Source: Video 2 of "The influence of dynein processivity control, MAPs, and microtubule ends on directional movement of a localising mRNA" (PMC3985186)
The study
The authors assemble RNA-motor complexes (RNPs) by incubating Drosophila embryo extract with bead-tethered, fluorescent hairy mRNA, elute them, and film them in a cell-free chamber to ask how native dynein-dynactin and its cofactors move an mRNA along microtubules.

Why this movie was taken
It is an example from the basic description of the assay, using the wild-type hairy 3'UTR (hWT), which includes its localisation signal. Magenta is Cy3-labelled RNA; control experiments indicate one fluorescent RNA molecule per RNP. Green is a stabilised, HiLyte 647-labelled microtubule fixed to the glass. Its plus end is out of view, towards the right, so left is the minus-end direction. The assay used 2.5 mM ATP, with no microtubule-associated proteins added for this experiment, and TIRF imaging at about 24 °C. Single panel, no printed clock or scale bar; the video covers 62.5 s and is 9.6 µm wide (about 105 nm per pixel). Acquisition was probably about 15 frames per second; many frames in the file appear to be duplicates. The identity of the separate bright green patches is not stated.

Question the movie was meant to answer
How does an individual hWT RNP behave on a microtubule over time, and how does its position change relative to the microtubule's polarity?

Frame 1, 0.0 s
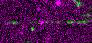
Each RNP here is a transport complex built on a single hairy mRNA, whose 3'UTR localisation signal recruits motors from embryo extract. In Drosophila, such signals are known to be bound by Egalitarian, which with Bicaudal-D links the RNA to dynein and its activator dynactin. Dynein spends ATP stepping toward microtubule minus ends, and in the embryo this carries hairy transcripts apically. None of these proteins is labelled; Cy3 reports only the RNA, so motor behaviour must be inferred from where the RNA goes.

The cell-free chamber strips away cytoplasm and added microtubule-associated proteins, leaving one RNP, one immobilised track of known polarity, and ATP. It can therefore ask whether the native complex moves steadily toward the minus end, reverses, diffuses along the lattice, pauses or detaches.

At the start, an RNA spot lies in line with the microtubule, between its brighter stretches, so an RNP is probably already bound there, with track available in both directions. The HiLyte 647 signal is patchy, so the gaps probably reflect faint labelling rather than a broken track. A second RNA spot sits away from this microtubule, perhaps stuck to the glass, and could serve as a stationary reference. A single frame cannot show whether the first RNP is moving.

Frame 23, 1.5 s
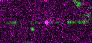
The RNP stays on the microtubule but does not simply run to the minus end. It drifts slightly plus-ward, slips back close to its starting point by about 0.7 s, then shifts plus-ward again, ending roughly half a micrometre nearer the plus end. The immobile HiLyte patches rule out stage drift, and the RNA spot stays in line with the track throughout, so the complex is probably tethered to the lattice and moving along it.

This back-and-forth could be one-dimensional diffusion through a weakly engaged motor or dynactin contact. Dynein-dynactin elsewhere can diffuse and take backward steps. A short plus-end-directed run, by dynein itself or a co-purified kinesin, would also fit; so brief a trace cannot separate these.

The second RNA spot was not a fixed reference, as I had suggested: it is gone by 0.3 s, and another off-track spot appears only fleetingly, as expected for RNAs diffusing through the thin TIRF layer. The RNP's persistence contrasts with these brief visits.

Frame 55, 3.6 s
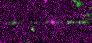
The RNP is still shuttling along the microtubule, and diffusion now looks more likely than a plus-end-directed run. It shifts about 0.3 µm plus-ward by 2.2 s, falls back to its 1.5 s position by 2.5 s, advances and partly retreats again, then moves roughly 0.5 µm plus-ward to end about 0.6 µm nearer the plus end. The HiLyte patches, and an RNA signal at the edge of the field, stay put.

Steps of this size imply a diffusion coefficient near 0.1 µm²/s. Such a walker would typically wander about this far in 2 s without any bias, so the net plus-ward shift need not mean kinesin activity. Brief motor-driven runs in alternating directions are not excluded.

A second RNA appears in line with the track at 1.7 s, about 0.9 µm plus-ward of the RNP and similarly bright, and is gone 0.13 s later; the original RNP is undisturbed. The newcomer probably touched the lattice without holding, or only passed close to it. Another RNA visits off-track between 2.3 and 2.5 s. Against these brief contacts the RNP's persistence stands out: it stays in line with the track despite each reversal, so its contact is probably loose enough to slide yet rarely lets go. Dynactin or a weakly bound dynein could provide it. ATP alone has not committed this complex to minus-end transport.

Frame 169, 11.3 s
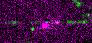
The RNP keeps wandering in both directions along the lattice, but its hold now changes: it locks in place for over a second. It slips about 0.3 µm minus-ward by 4.2 s, climbs almost 1 µm plus-ward by 6.2 s, then from 7.0 to 8.3 s stays within a few tens of nanometres while its RNA signal is brighter than before, as expected of a complex that does not move during each exposure. It then shifts about 0.5 µm plus-ward within 0.3 s, reaches its furthest plus-ward point near 10.3 s, and returns about 0.7 µm minus-ward by 11.3 s. It ends some 0.3 to 0.4 µm plus-ward of its 3.6 s position.

Overall the shifts give a diffusion coefficient near 0.05 µm²/s, and unbiased diffusion could produce the net displacement by chance. The same diffusion would very rarely leave it so still for 1.3 s, so the halt probably reflects firmer binding, perhaps by a motor domain that is strongly attached but not stepping. The uneven pace and the reversals argue against one processive kinesin run.

The RNA signal is weak between 9.5 and 10.1 s, but it can be followed from image to image at nearly the same place, so replacement by another RNP is unlikely.

A much brighter RNA spot appears at 11.3 s beside the microtubule, about 1 µm minus-ward of the RNP. It lies off the track axis, so it probably arrived from solution, perhaps as an aggregate, and binding is not shown.

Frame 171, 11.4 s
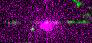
The large Cy3-RNA object that has just arrived beside the microtubule is brightening very quickly. Within about 0.1 s its signal spreads from roughly 0.7 to 1.4 µm across, while its centre shifts only about 0.2 µm. RNA assembly is unlikely to build this much material so fast. More probably an aggregate of many RNAs is sinking deeper into the TIRF field, where excitation rises steeply, and saturated glare exaggerates its size. Tumbling or lateral motion during the exposure could add to the spread.

Its light now overlaps the track, but its centre remains about 0.3 to 0.4 µm off the axis, so the frames still do not show it binding the microtubule or being carried by motors. It is much too bright to treat as a single-RNA complex.

The original RNP appears to persist as a weaker signal on the track, just plus-ward of the glare and close to its 11.3 s position. The glare obscures its minus-ward side, so a small step cannot be judged here.

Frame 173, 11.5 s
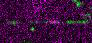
The large RNA object has left the TIRF layer within about 0.1 s, which marks it as a passing visitor from solution rather than cargo on the microtubule. In a companion movie from the same study, a unidirectional hWT RNP runs toward the minus end at about 1.4 µm/s; even at that pace a motor could have carried the object only about 0.2 µm in that time, and no displaced bright spot is visible. Bleaching is also unlikely to erase so strong a signal this fast. An aggregate a few hundred nanometres across could instead diffuse out of the thin illuminated layer on this timescale.

The original RNP is still in line with the track, as a weak, patchy Cy3 signal close to where it was at 11.3 to 11.4 s. Any step is within the uncertainty of so diffuse a spot. The encounter therefore neither visibly displaced the RNP nor triggered minus-end transport.

With the glare gone, faint HiLyte signal shows along the axis minus-ward of the RNP, supporting a continuous but weakly labelled track there.

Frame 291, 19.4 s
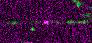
The RNP drifts toward the minus end, the direction expected of dynein, but it does so by stillness followed by renewed shuttling rather than by steady progress. It covers about 0.9 µm in 7.9 s, averaging 0.1 µm/s. It slows and then holds nearly still from about 13.3 to 14.6 s, slips minus-ward to 16.5 s, recovers roughly 0.3 µm, falls about 0.6 µm minus-ward by 17.7 s, then moves nearly 0.6 µm back plus-ward by 18.4 s before returning by 19.2 s.

These clear plus-ward moves, at up to about 0.8 µm/s, argue against dynein stepping steadily through the whole interval. The steps give a diffusion coefficient of about 0.04 to 0.06 µm²/s, at the low end of earlier values, and such a walker would typically wander about 0.8 to 1 µm in this time, so the net drift needs no bias.

The quiet second near 14 s is looser than the earlier lock at 7 to 8.3 s, but it points the same way: lattice contact probably tightens from time to time. Dynein engagement could do this, yet nothing here shows that the tight phases produce minus-end steps. The RNA signal keeps similar brightness and width throughout and can be followed from image to image, so neither joining nor replacement by another RNP is needed.

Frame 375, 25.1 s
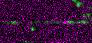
The RNP has reversed into a sustained plus-ward excursion, the opposite of what minus-end dynein transport would give. The complex barely moves until 20.4 s, then travels about 1.5 µm plus-ward in 1.7 s at roughly 0.8 to 0.9 µm/s, with only small back-steps. It slows after 22.1 s, gains another 0.5 µm by 23.7 s, and holds near that position to 25.1 s.

Such a one-way stretch is suggestive of motor-driven movement, by dynein stepping plus-ward or a co-purified kinesin. However, step sizes give a diffusion coefficient near 0.08 µm²/s, and an unbiased walker would typically wander about 1 µm in this interval. A 2 µm excursion would be uncommon but not extraordinary, particularly in a long record. The uneven pace also fits diffusion.

The RNA signal is faint and spread at 22.3 s, when another RNA also appears off-track, but the RNP's own signal is visible on the axis in the images before and after and advances by only a few tenths of a micrometre between them. One RNP therefore probably made the whole excursion, rather than two exchanging places.

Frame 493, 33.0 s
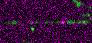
The RNP extends its plus-ward excursion and then reverses, so the near-stop at 25.1 s was a pause, not the end. From 25.3 s it moves about 1 µm further plus-ward, roughly 0.9 µm/s, and turns between 26.4 and 27.1 s. It drifts back about 1 µm by 31.4 s, averaging 0.2 µm/s, then drops nearly 0.9 µm minus-ward in 0.8 s, reaching its lowest point at 32.2 s. It does not stay there: it rebounds about 0.6 µm plus-ward by 32.9 s, and finishes only about 0.2 to 0.3 µm minus-ward of its 25.1 s position.

The whole plus-ward excursion since 20.4 s is now nearly 3 µm, about three times what unbiased diffusion typically covers in 6 s, which strengthens the case for a motor-driven stretch. The quick minus-ward drop, about 1 µm/s, is within dynein's range, but the immediate rebound argues against sustained dynein engagement. Step sizes still give a diffusion coefficient near 0.09 µm²/s, so diffusion remains viable.

The RNA signal stays on the axis through both reversals, probably reflecting a persistent, slidable attachment. A bright RNA object far off-track behaves differently from the earlier brief visitors: it appears at 27.1 s, stays in one place for about 1.6 s and vanishes after 28.7 s, as expected of an RNA object stuck temporarily to the glass.

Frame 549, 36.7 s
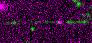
The RNP is back to short-range shuttling, with no commitment to either microtubule end. It slips about 0.3 µm minus-ward by 33.6 s, creeps about 0.6 µm plus-ward over the next 2 s, then drops back about 0.5 µm by 36.1 s and slightly further by 36.7 s. It finishes only about 0.3 µm minus-ward of where it was at 33.0 s.

These steps give a diffusion coefficient near 0.07 µm²/s, close to earlier values, so the same loose, slidable attachment probably persists and this stretch needs no motor bias. The quick minus-ward return, roughly 0.8 µm/s, is within dynein's range elsewhere, but one such step cannot distinguish a power-driven burst from diffusion. The RNP turns back beside a brightly labelled stretch of microtubule, which is probably no barrier, since by earlier position estimates it had already been beyond that edge at 26.4 s.

The RNA signal stays in line with the track throughout, though faint or spread in places. A large RNA object far off-track only at 36.7 s is probably another visitor from solution.

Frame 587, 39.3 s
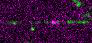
The RNP jitters in place for about 2 s, then makes one abrupt shift toward the minus end. It moves about 0.2 µm plus-ward by 37.6 s, slips roughly 0.45 µm minus-ward by 38.0 s, and regains its starting position by 38.9 s. It then moves about 0.6 µm minus-ward by 39.3 s, which accounts for the whole net displacement.

That last shift averages at least 1.5 µm/s. This is fast compared with reconstituted mRNA-dynein complexes, about 0.4 µm/s (PMC6056235), but close to the 1.4 µm/s or so of a unidirectional hWT RNP in a companion movie of this study, so speed alone does not separate a dynein burst from a diffusive slide. With the earlier diffusion coefficient, steps near 0.3 µm would be typical, making this one large but plausible; the interval as a whole gives about 0.1 µm²/s. Only continued minus-ward movement would argue for dynein engagement.

The RNA signal, diffuse at 38.0 to 38.4 s, is bright and still on the axis at the end. The large off-track RNA object is gone by 37.2 s, supporting a passing visitor from solution.

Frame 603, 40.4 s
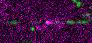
The RNP keeps moving toward the minus end, the continuation I said would argue for dynein engagement, so a motor-driven run is now more plausible. It covers nearly 0.6 µm in 1.1 s, about 0.5 µm/s, a pace within dynein's range in other assays. It starts slowly, holds roughly still between 39.6 and 39.8 s, then continues minus-ward and is fastest at the end, with no resolvable plus-ward step. With the preceding shift, the complex has gone about 1.2 µm minus-ward since 38.9 s.

The RNA signal stays on the axis and mostly bright and compact, as expected of a firmly bound complex. Most shifts are below the 0.16 µm or so that the earlier diffusion coefficient predicts per 0.18 s, and they add up in one direction. Still, unbiased diffusion would typically cover 0.4 µm in this time, so chance is not excluded.

A diffuse RNA signal appears off-track only at 40.4 s, minus-ward of the RNP, probably another visitor from solution.

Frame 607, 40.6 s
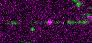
The RNP stops advancing toward the minus end: over less than 0.2 s it holds roughly in place or slips about 0.1 µm plus-ward, while the HiLyte patches stay put. That is only about one camera pixel, and the RNA signal also changes from elongated along the axis to compact, so a real backward step is not established.

Continued movement at the previous 0.5 µm/s would have carried the RNP a little under 0.1 µm minus-ward, and no such advance is seen. Dynein may have paused, or a loosely held complex may have stopped drifting. With the earlier diffusion coefficient, a typical shift in this time would be about 0.15 µm, so the interval neither supports nor excludes a motor-driven run.

The RNP remains bright and on the axis, so it is probably still attached. The diffuse off-track RNA has largely faded, as expected of a visitor from solution.

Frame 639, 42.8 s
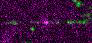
The RNP first holds still, then resumes moving toward the minus end, so the halt at 40.6 s was a pause. It stays within about one camera pixel until 41.4 s, moves roughly 0.3 µm minus-ward by 42.0 s, slips back 0.15 to 0.2 µm by 42.4 s, then advances nearly 0.3 µm by 42.8 s. The net gain is about 0.4 µm.

Since 38.9 s the complex has gone about 1.5 µm minus-ward, nearly twice what unbiased diffusion at the earlier coefficient typically covers in that time. Dynein stepping intermittently, with pauses and slips, is therefore plausible. Steps here are also smaller than before, implying a diffusion coefficient near 0.03 µm²/s, perhaps from firmer lattice contact. Yet six intervals and one backward slip still fit slower diffusion.

The RNA stays on the axis, dimming briefly at 42.4 s. A large RNA object off-track near the plus-ward microtubule segment appears only at 41.0 s, probably another visitor from solution.

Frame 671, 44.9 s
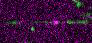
The RNP reverses toward the plus end, so the stop-start minus-ward progress since 38.9 s did not become sustained dynein transport. For just over a second it edges plus-ward with small retreats, gaining about 0.3 µm by 44.1 s. It then moves plus-ward much more consistently, adding about 0.75 µm by 44.9 s at roughly 0.9 µm/s. This undoes about two-thirds of the preceding 1.5 µm minus-ward gain.

The faster stretch has the pace of a motor, and resembles the plus-ward movement that began at 20.4 s; dynein moving plus-ward or a co-purified kinesin could produce it. It is short, however, and the interval's steps give a diffusion coefficient near 0.07 µm²/s, for which about 0.5 to 0.6 µm net in 2.1 s is typical, so 1 µm is large but not exceptional. No single shift is fast enough to require release and rebinding. The change from hesitant to brisk movement may reflect changing strength of lattice contact, or just chance.

The RNA remains bright and on the axis, so the RNP probably stays attached.

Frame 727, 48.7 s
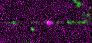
The RNP turns back toward the minus end while shuttling, not by a steady run. It stays in place until about 45.6 s and drops about 0.5 µm minus-ward by 46.0 s. It then wanders rather than halting: it regains about 0.35 µm by 46.4 s, falls back about 0.5 µm by 47.2 s, regains 0.4 µm by 47.7 s, and drops again by 48.1 s. The net shift of about 0.7 µm undoes most of the preceding 1 µm plus-ward excursion.

The drops reach speeds of 1 µm/s or more, within dynein's range, so brief stepping is possible. But each is largely undone within a second, and the interval gives about 0.07 µm²/s, which would typically yield about 0.7 µm net without bias. Loose sliding is therefore sufficient here; there is no firm lock like the one at 7.0 to 8.3 s.

The on-axis RNA is brighter and broader at 48.7 s, for a single image. The RNP may briefly sit closer to the glass, or another RNA may pass over it, since other RNAs appear briefly off-track at about 47.4 and 48.4 s.

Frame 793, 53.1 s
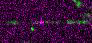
The RNP continues toward the minus end on balance, but a large plus-ward reversal interrupts it. It moves about 0.55 µm minus-ward by 50.0 s, slides back about 0.65 µm plus-ward by 50.8 s, past its 48.7 s position, then advances about 0.9 µm minus-ward by 53.1 s, mostly in drops between 52.2 and 53.0 s. The net gain is about 0.8 µm.

The plus-ward return, at roughly 0.9 µm/s, is as fast as the minus-ward moves, which is what unbiased sliding gives and what intermittent dynein stepping alone does not. Since 44.9 s the RNP has gone about 1.5 µm minus-ward; at the current diffusion coefficient, near 0.065 µm²/s, about 1 µm would be typical, so the drift is unremarkable. The RNP is now back almost exactly at its starting point, so phases of net drift have largely cancelled, as expected of a bidirectional walker.

The broad RNA signal of 48.7 s is compact again in the next images, which argues against a second RNP joining. The RNA dims at 52.4 s but stays on the axis, close to where it was before and after.

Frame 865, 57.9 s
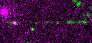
The RNP now makes its largest and fastest excursion toward the minus end. It stays put until 54.1 s, then sweeps about 1.8 µm minus-ward in 0.7 s, halts until 55.4 s, slips another 0.7 µm minus-ward by 55.9 s, returns over 0.5 µm plus-ward by 56.5 s, then advances about 1.1 µm onto the minus-ward HiLyte-labelled stretch by 57.1 s. By 57.9 s it has slipped back roughly 0.25 µm.

The net 2.8 µm in 4.8 s is about three times what a diffusion coefficient near 0.08 µm²/s typically gives. The sweep at 54.1 to 54.7 s stands out most: such a walker would almost never go so far in 0.7 s, so diffusion with one constant coefficient is a poor fit here. Yet at about 2.7 µm/s it is nearly twice as fast as a unidirectional hWT RNP in a companion movie, about 1.4 µm/s, so ordinary dynein stepping alone does not fit either. A brief phase of much looser sliding, perhaps helped by dynein, is my best guess. The final advance, about 1.7 µm/s, is close to the companion RNP's speed.

The RNA is visible on the axis in every image through the sweep, moving 0.5 µm or less between images, so release, rebinding or exchange with another RNP is unlikely. The halt and the plus-ward return show no lasting dynein engagement. The large RNA object seen at 57.9 s lies about 1 µm off-track, probably another visitor.

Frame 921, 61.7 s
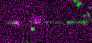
The RNP reverses again, so its large excursion did not become sustained minus-end transport. It first advances about 0.8 µm minus-ward to its furthest point at 58.9 s, about 3.7 µm minus-ward of its start. It returns about 0.5 µm by 59.5 s, dips minus-ward once more to about 59.9 s, then moves about 0.7 µm plus-ward by 61 s and slows. It ends about 0.2 µm plus-ward of its 57.9 s position.

These shifts give a diffusion coefficient near 0.07 µm²/s, so loose sliding could explain this stretch, as could alternating motor-driven bursts. The microtubule's end probably did not force the reversal, since faint HiLyte signal appears to extend beyond the turning point.

The complex is now about 2.6 µm minus-ward of its start, roughly what unbiased diffusion typically gives in a minute. The net displacement therefore offers no support for dynein bias across the whole record, even though the sweep at 54 s remains hard to explain by constant diffusion; a small bias remains possible.

A diffuse RNA signal overlapping the axis plus-ward of the RNP at 61.7 s is probably another visitor; binding is not shown.

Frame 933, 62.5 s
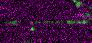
The RNP holds its place on the microtubule for about 0.7 s, within roughly one camera pixel. Its Cy3 signal weakens at 62.4 s, no more than in earlier flickers, and is no longer resolvable at 62.5 s, when it is fainter than at any earlier moment. The RNP may have detached and left the TIRF layer, or its few fluorophores may have bleached. A rapid slide is also possible, though the faint signal on the axis about 1.6 µm plus-ward is too weak to identify as the same RNP. With only one final image, lasting release cannot be established.

HiLyte signal extends minus-ward to the field edge, supporting my view that track was still available. Another RNA object flares over the axis at 62.2 s, plus-ward of the RNP, and disappears, as expected of a visitor.

The signal could be followed from image to image for about a minute, so this was probably one RNP throughout, moving both ways and ending about 2.6 µm minus-ward of its start. Most successive steps look uncorrelated in direction, as in loose diffusion along the lattice, broken by at least one firm halt and one unusually fast minus-ward sweep. Brief dynein-driven bursts remain possible, but the movie does not prove a directional bias.

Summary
Each RNP is a complex carrying one hairy mRNA, which is known to recruit dynein-dynactin through adaptors that bind its localisation signal. Only the RNA is labelled here, so motor activity must be inferred from its movement. At 0.0 s an RNP already lies on the microtubule, and its signal can be followed from image to image for about a minute, so it is probably one complex throughout. It shuttles plus-ward to about 2.2 µm from its start by 10.3 s, locking in place from 7.0 to 8.3 s on the way, then wanders back minus-ward until 19.4 s. A nearly 3 µm plus-ward excursion follows between 20.4 and 27 s, then reverses. Minus-ward progress from 38.9 to 42.8 s is largely undone by 44.9 s, and by 53.1 s the RNP is back at its starting point. It then goes 2.8 µm minus-ward by 57.9 s, including 1.8 µm in 0.7 s, turns at 58.9 s, and partly returns. Its signal is lost at 62.5 s, through detachment, bleaching or rapid movement. A loose, slidable attachment, perhaps through dynactin or weakly engaged dynein, probably explains most of this; changes in lattice contact and brief motor-driven bursts may add to it.

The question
The movie answers partly. It shows clearly that one RNA signal stays in line with one microtubule for about a minute while moving repeatedly in both directions, with occasional halts. Plus-ward displacement is clearest from 0.0 to 10.3 s, from 20.4 to 27 s and from 42.8 to 44.9 s; minus-ward movement is clearest from 38.9 to 42.8 s and from 53.1 to 57.9 s. The last well-resolved positions lie about 2.6 µm minus-ward of the start. Over times up to about 1 s the steps fit diffusion at about 0.08 µm²/s, with no tendency to continue in the same direction. Unbiased diffusion at this rate typically gives about 3 µm in a minute, so one trajectory cannot establish a minus-end bias. In a companion movie of the same study, a unidirectional hWT RNP runs steadily toward the minus end at about 1.4 µm/s, so the assay does support processive transport and this RNP is in a different mode. Purified hairy RNA, Egl/BICD2, dynein and dynactin also give both processive and diffusive complexes (PMC6056234). The movie does not identify the motor or prove that movement needs ATP.

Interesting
1. The RNP's mobility changes. It stays within a few tens of nanometres from 7.0 to 8.3 s, which diffusion at its usual rate would very rarely produce, and is quiet again from 13.3 to 14.6 s. It may switch between tight and loose lattice contact. I am fairly sure of the first halt, but unsure that distinct states exist. Many tracks could be tested with hidden-state analysis, comparing ATP, ADP and ATP plus vanadate.

2. The minus-ward sweep at 54.1 to 54.7 s averages about 2.7 µm/s, too far for the RNP's usual diffusion and nearly twice the speed of the unidirectional companion RNP. The RNA is visible on the track throughout, so release or exchange is unlikely; a brief, looser sliding state is my best guess, with low confidence. Faster imaging and dual-labelled RNA and dynein or dynactin would help.

3. Large RNA objects come and go, notably from 11.3 to 11.5 s, without visible capture by the track; one stays off-track in one place from 27.1 to 28.7 s, probably stuck to the glass. They may be multi-RNA aggregates whose motors are absent, inactive or inaccessible. I am fairly sure they are transient, but unsure what they are. Calibrated brightness, two-colour RNA mixing and extract-free controls would test this.

